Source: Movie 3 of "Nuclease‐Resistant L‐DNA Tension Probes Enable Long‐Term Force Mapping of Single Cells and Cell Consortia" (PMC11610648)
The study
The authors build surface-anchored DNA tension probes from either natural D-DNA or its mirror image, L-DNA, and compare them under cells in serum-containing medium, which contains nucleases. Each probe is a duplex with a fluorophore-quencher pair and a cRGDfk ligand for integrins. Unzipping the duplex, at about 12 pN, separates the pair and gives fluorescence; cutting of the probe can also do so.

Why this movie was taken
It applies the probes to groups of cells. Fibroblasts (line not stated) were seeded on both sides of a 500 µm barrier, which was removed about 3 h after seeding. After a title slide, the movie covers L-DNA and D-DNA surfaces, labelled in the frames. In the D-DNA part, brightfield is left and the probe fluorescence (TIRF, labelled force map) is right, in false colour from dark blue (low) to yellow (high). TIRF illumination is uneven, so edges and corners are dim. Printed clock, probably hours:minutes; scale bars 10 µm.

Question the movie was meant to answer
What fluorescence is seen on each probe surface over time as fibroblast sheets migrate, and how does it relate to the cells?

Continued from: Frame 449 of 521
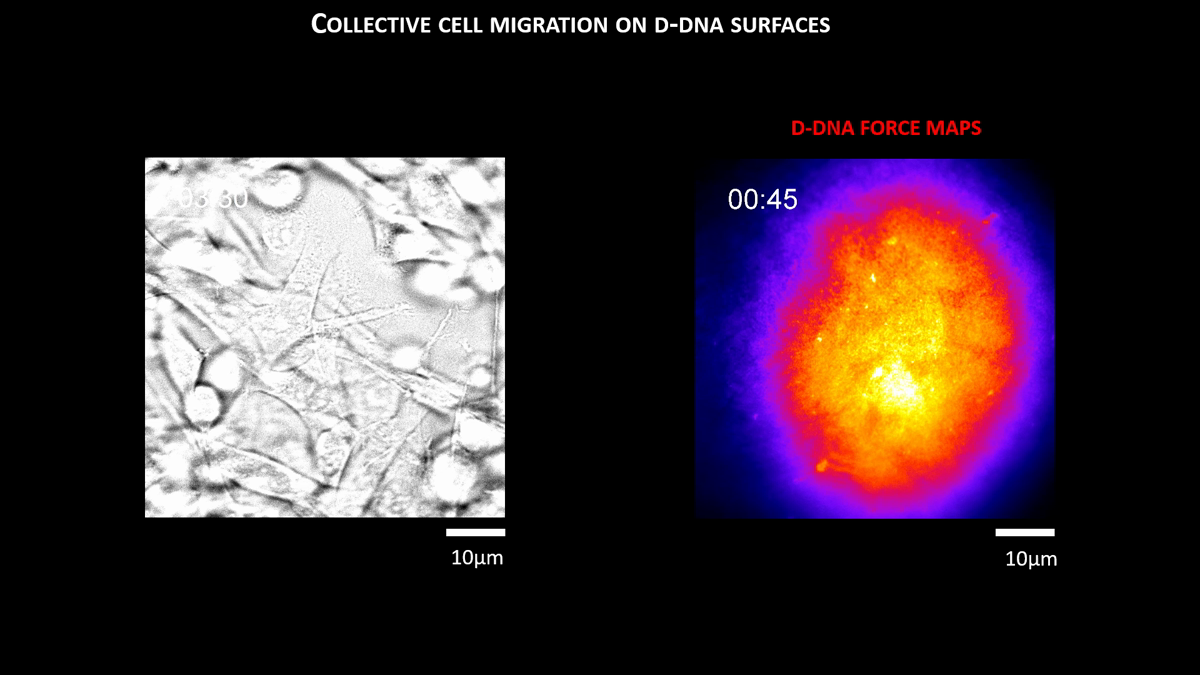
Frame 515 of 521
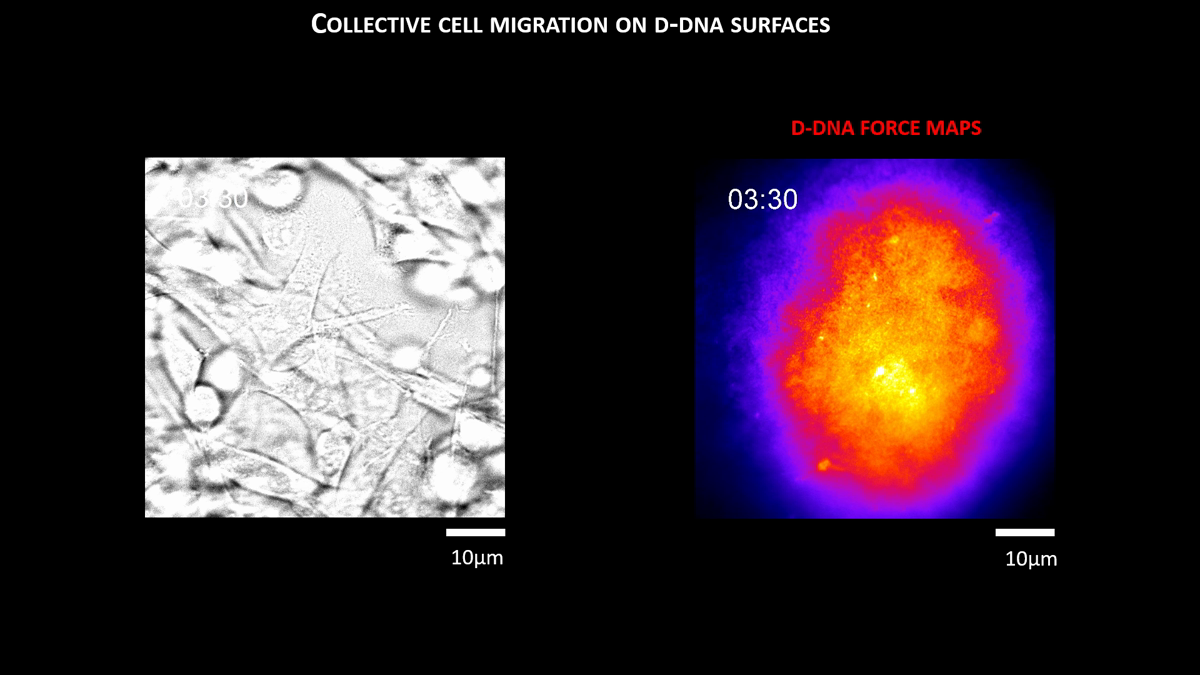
The D-DNA probes never build a lasting record of the fibroblasts' adhesions, even as these cells crawl, spread and divide. Both clocks now read 03:30, so cells and signal can be compared: the open surface at the upper right still glows, and the overlapping cells and their straight processes leave no clear outline or rows of streaks. On L-DNA, the same period built dense adhesion records.

There is, however, a brief local response. At 01:00 two new bright spots lie beneath the tips of two protrusions advancing from the lower margin, and until about 01:45 the central patch brightens where several fronts converge, while the cell-free upper surface stays flat. The cells therefore probably cause it, by unzipping remaining intact probes or by cutting them locally. Most of the gain is gone by 02:00 and the patch ends dimmer than at 00:45. Ruptured probes should stay lit, so the loss needs dye removal, probably by continued cutting, or photobleaching. Bleaching alone fits poorly, because from 00:15 the centre and right side dim by roughly 15% on the display scale while the upper open surface and the area under the granular cell hardly change. The persistent bright specks are probably fixed deposits or defects.

Cutting best explains the lost force readout, though brightness alone cannot separate it from incomplete quenching.

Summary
Fibroblasts grip cRGDfk through integrins and pull with actomyosin. Above about 12 pN, this should unzip the probe and leave its dye lit on the surface, so the map accumulates past pulling.

On L-DNA, signal at 00:00 already lay beneath edges and protrusions. Between 00:00 and 03:30 the fibroblasts crawled in individually, narrowing their opening to a curved channel. The top cell's front advanced about 15 µm between 00:15 and 03:00, most of its nuclear movement following after 01:00, and a right-hand neighbour went about 20 µm. The top cell's probe signal extended about 6 µm by 00:45 and about 18 µm by 03:30, keeping within about a micrometre of its edge at matched times, while older streaks stayed lit.

On D-DNA, a broad glow was present at 00:00, even over open surface. The fibroblasts covered most of the lower opening by 03:00, and one rounded up and divided into two by 03:30, but no rows of adhesion streaks appeared. The central glow brightened locally from 01:00 to about 01:45, beginning beneath advancing cell tips, then faded. Nuclease cutting, with later dye loss or photobleaching, probably explains the lost pattern.

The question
The movie answers the descriptive question clearly and the mechanism partly. On L-DNA, streaks lie under cell margins, extend as cells advance and persist, while open surface stays much darker (frames 95, 235, 301). On D-DNA, a diffuse glow covers open and occupied surface alike and never resolves cell margins, although the cells migrate (frames 317, 383, 449, 515).

This supports local integrin tension on L-DNA and loss of the readout on D-DNA, probably by cutting. The paper's Movie 1 agrees: around a single cell on D-DNA, a ring is resolved at 00:00, then the cell-free surface brightens steadily for 9.5 h, while L-DNA stays dark away from cells. Nuclease degradation of conventional duplex probes within 6 h of seeding is also reported on hydrogels (PMC10360067). Cutting is still not proved here: no nuclease-free or cell-free control is shown, display scaling may differ, each surface has one field, and the D-DNA open surface does not brighten further. Nor does the movie show closure of the full 500 µm gap.

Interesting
1. On L-DNA, the granular cell brightens its patch strongly by 00:45 and beyond, yet its body shifts only about 4 µm and its front about 6 µm by 03:00. Strong anchorage may slow it, or signal may simply pile up where a cell stays. The mismatch is fairly sure, its cause not. Reversible probes with paxillin imaging, before and after mild myosin inhibition, could separate these.

2. Fibroblasts spread, migrate and even divide on D-DNA despite the lost readout. They may use remaining cRGD, serum proteins or secreted fibronectin. The behaviour is clear; the substitute adhesion is a guess. Fibronectin staining, labelled ligand and integrin-blocking antibodies would test it.

3. On D-DNA, spots brighten under two advancing tips at 01:00 and the gain around them is mostly gone by 02:00. Cells may unzip the last intact probes, whose dye is then cut away, or carry nucleases at their surface that first light and then strip probes. The timing and place are fairly clear, the cause not. Non-ligand D-DNA probes, nuclease inhibitors, and separate labels on anchored and ligand strands could tell.

